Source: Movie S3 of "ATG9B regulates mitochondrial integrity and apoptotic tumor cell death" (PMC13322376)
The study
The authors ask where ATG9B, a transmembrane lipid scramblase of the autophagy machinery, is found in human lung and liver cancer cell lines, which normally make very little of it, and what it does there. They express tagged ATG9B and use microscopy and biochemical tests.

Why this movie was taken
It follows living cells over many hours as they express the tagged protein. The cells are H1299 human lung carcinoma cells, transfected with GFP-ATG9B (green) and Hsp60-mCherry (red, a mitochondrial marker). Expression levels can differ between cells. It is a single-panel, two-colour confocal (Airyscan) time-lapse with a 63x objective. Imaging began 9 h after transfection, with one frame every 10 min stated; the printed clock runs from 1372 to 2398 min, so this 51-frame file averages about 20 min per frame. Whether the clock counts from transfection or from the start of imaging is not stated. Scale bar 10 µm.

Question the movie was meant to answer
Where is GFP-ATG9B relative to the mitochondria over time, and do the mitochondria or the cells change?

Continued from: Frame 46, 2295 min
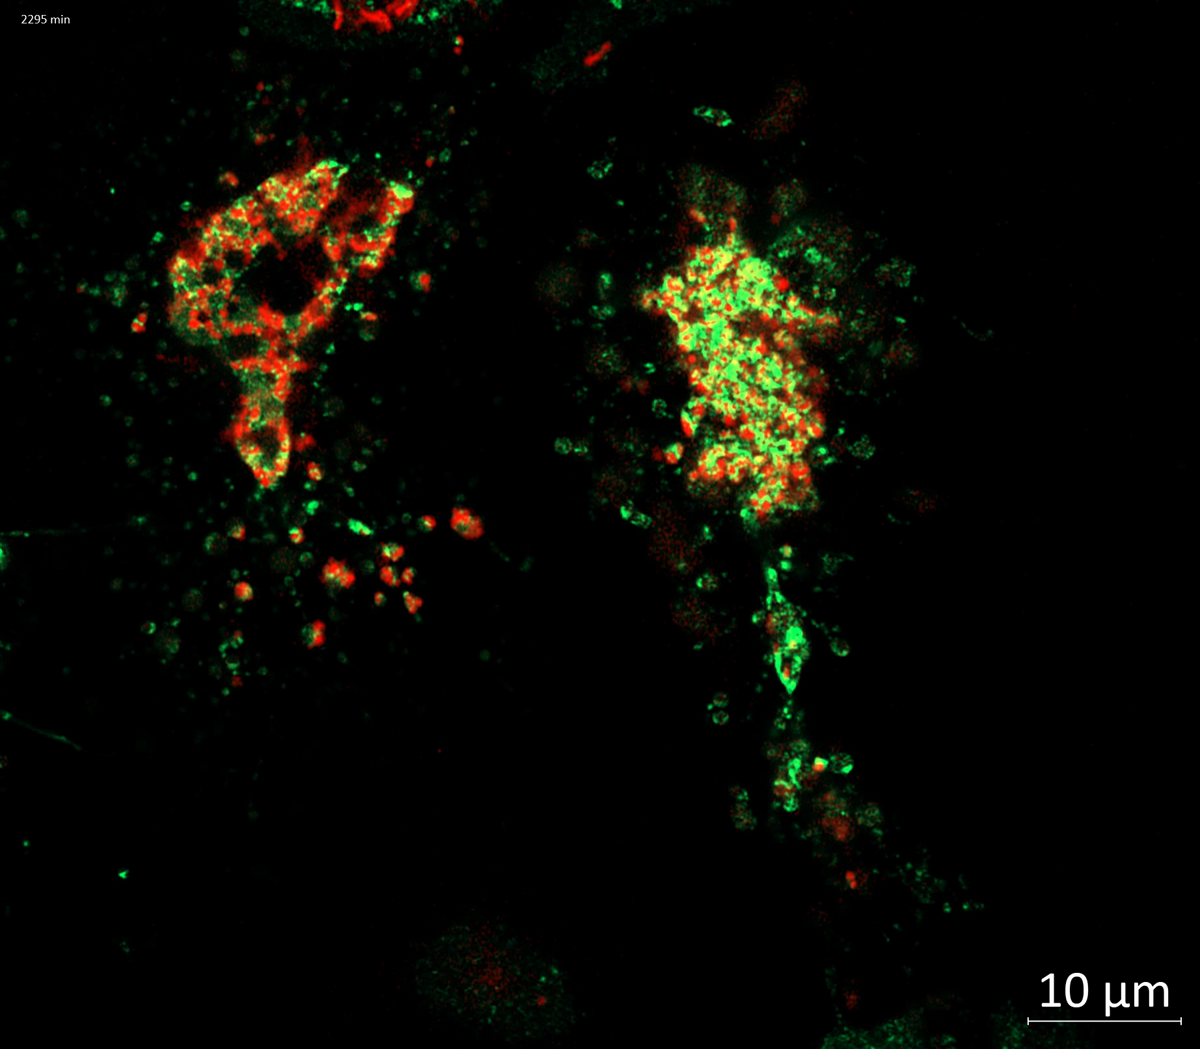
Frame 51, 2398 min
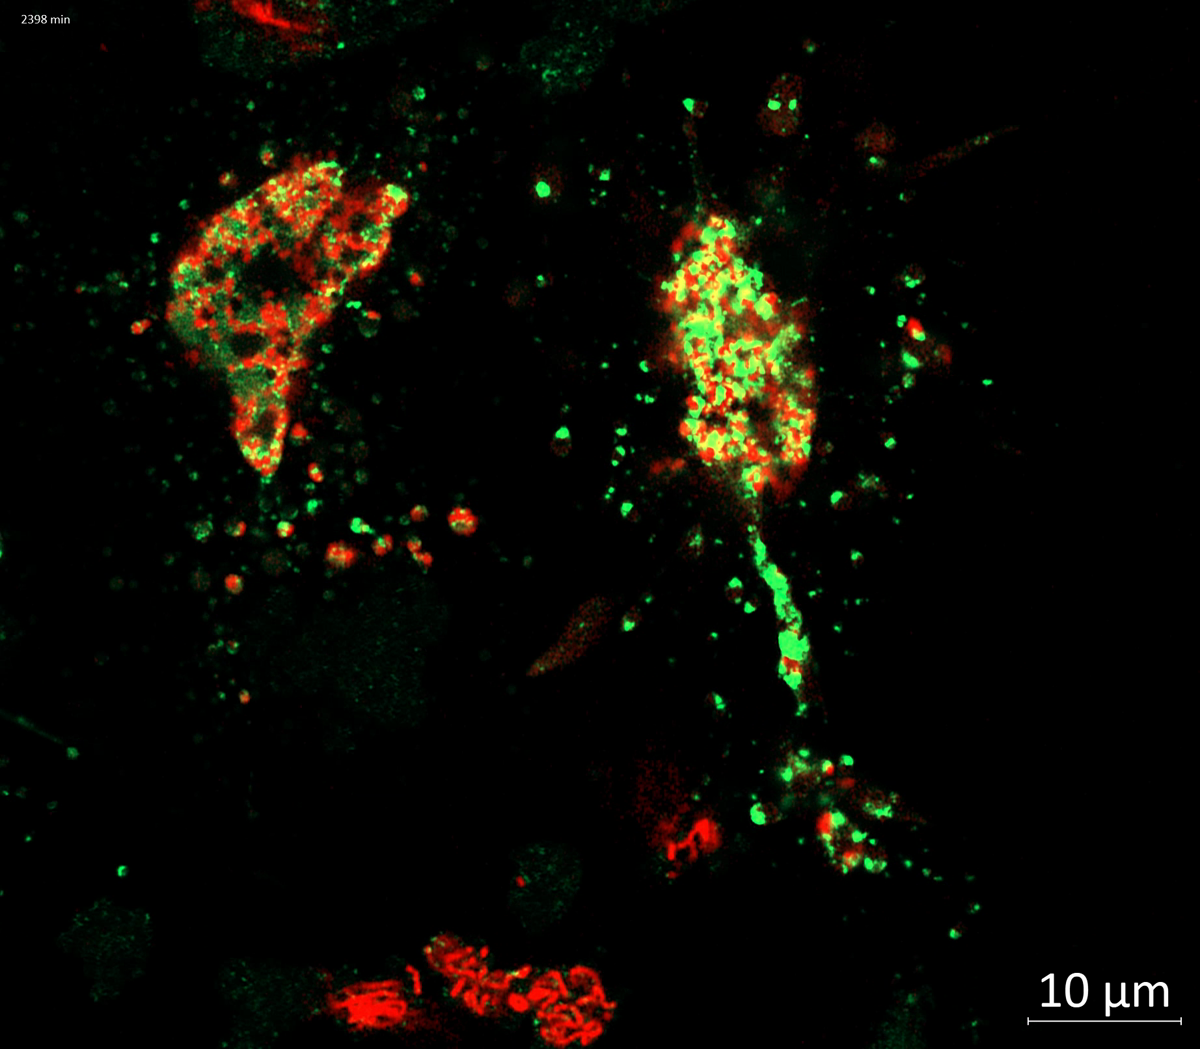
The broad cell has stopped contracting strongly and is now settling as a dead remnant, while its membranes keep reorganising. The body smooths into an oval and holds its position from about 2357 min. GFP-ATG9B inside it coarsens into bright patches that separate more clearly from the rounded mitochondria, so the two stay adjacent rather than merging. In many released bodies, ATG9B puncta and rims condense into a single compact cap. Passive membrane fusion or aggregation after death could explain this without active recruitment. The near part of the tail condenses from beads into a continuous ATG9B-rich strand rejoined to the body by 2357 min, while its far end stays fragmented.

The elongated cell's remnant barely changes. Below both, mitochondria with little ATG9B come into view from 2357 min and remain mostly tubular, so nearby cells probably survive. High ATG9B, clustering and death coincide in the broad cell, but this movie cannot show that ATG9B caused either.

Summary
ATG9 proteins normally scramble membrane lipids and travel on vesicles. Here, transfected H1299 cells carry GFP-ATG9B while Hsp60-mCherry marks the mitochondrial matrix. At 1372 min the elongated cell holds fine ATG9B puncta and spread tubular mitochondria. The broad cell has brighter ATG9B clumps, already-clustered mitochondria and diffuse Hsp60-mCherry. By 1474–1535 min its ATG9B compartments have gathered into that cluster, probably through microtubule transport plus local contact, while the diffuse Hsp60-mCherry falls to about a quarter. Fine overlap then stays on a plateau until about 2191 min, as the cluster changes shape, ATG9B shifts between patches and outlines of short mitochondria, and the cell crawls and grows a tail. The elongated cell moves mitochondria into a process that extends, withdraws and partly re-advances. Its footprint shrinks by a third and its average ATG9B signal nearly doubles, approaching the broad cell's, without mitochondrial clustering.

Each cell then fails abruptly. The elongated cell's mitochondria fragment and round up at 2129–2150 min as it shrinks. The broad cell's round up by 2253 min, and its body contracts and sheds fragments by 2295 min. By 2398 min both are remnants, probably dead, although neighbours keep tubular mitochondria.

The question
The movie answers this partly. In the broad cell, GFP-ATG9B overlap with clustered mitochondria rises from near chance at 1372 min to a plateau by about 1575 min and often outlines them, as at 1841 and 2150 min. Many puncta stay separate and some mitochondria carry little ATG9B, so association is selective; in the elongated cell fine overlap never rises. Contact or tethering is supported; insertion into the outer membrane is not resolved. Mitochondria and cells clearly change: clustering persists in the broad cell, and both followed cells fragment or round their mitochondria and collapse (2129–2150 and 2253–2295 min). In the paper's GFP-vector movie (S1), the followed cell keeps tubular mitochondria to 2704 min although it rounds and forms vacuoles; in its other ATG9B movie (S2), overlap and fragmentation grow over many hours. That fits an ATG9B effect, but these are few cells. Clustering predates this movie, and the elongated cell dies first without it, so clustering is not required and cause is not shown.

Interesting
1. The broad cell's mitochondria shorten by 2233 min and are round by 2253 min, when the margin is already blebbing but most of the body's contraction is still to come. Mitochondrial failure may therefore precede execution of death. The order is fairly clear in this one cell; in the elongated cell, fragmentation and shrinkage overlap. Membrane-potential and caspase reporters, with Drp1 or caspase inhibitors and scramblase-dead ATG9B, would test it.

2. ATG9B rims swollen mitochondria at 2253 min and later condenses into caps on released bodies. It might be retained on damaged membranes, or simply aggregate as membranes fuse. I am moderately sure of the rims and unsure of the cause. LC3, Golgi and outer-membrane markers, correlative electron microscopy and acute depolarisation could separate these.

3. Diffuse Hsp60-mCherry fills the broad cell at 1372 min and falls to about a quarter by 1535 min, just as ATG9B gathers on the cluster. Mitochondria in both cells stay as bright, so bleaching is unlikely. This could mean delayed import or clearance of excess reporter, and the early excess might itself stress mitochondria. The loss is clear; its link to ATG9B is a guess. Comparing Hsp60-mCherry alone, endogenous Hsp60 and fractionation would test it.

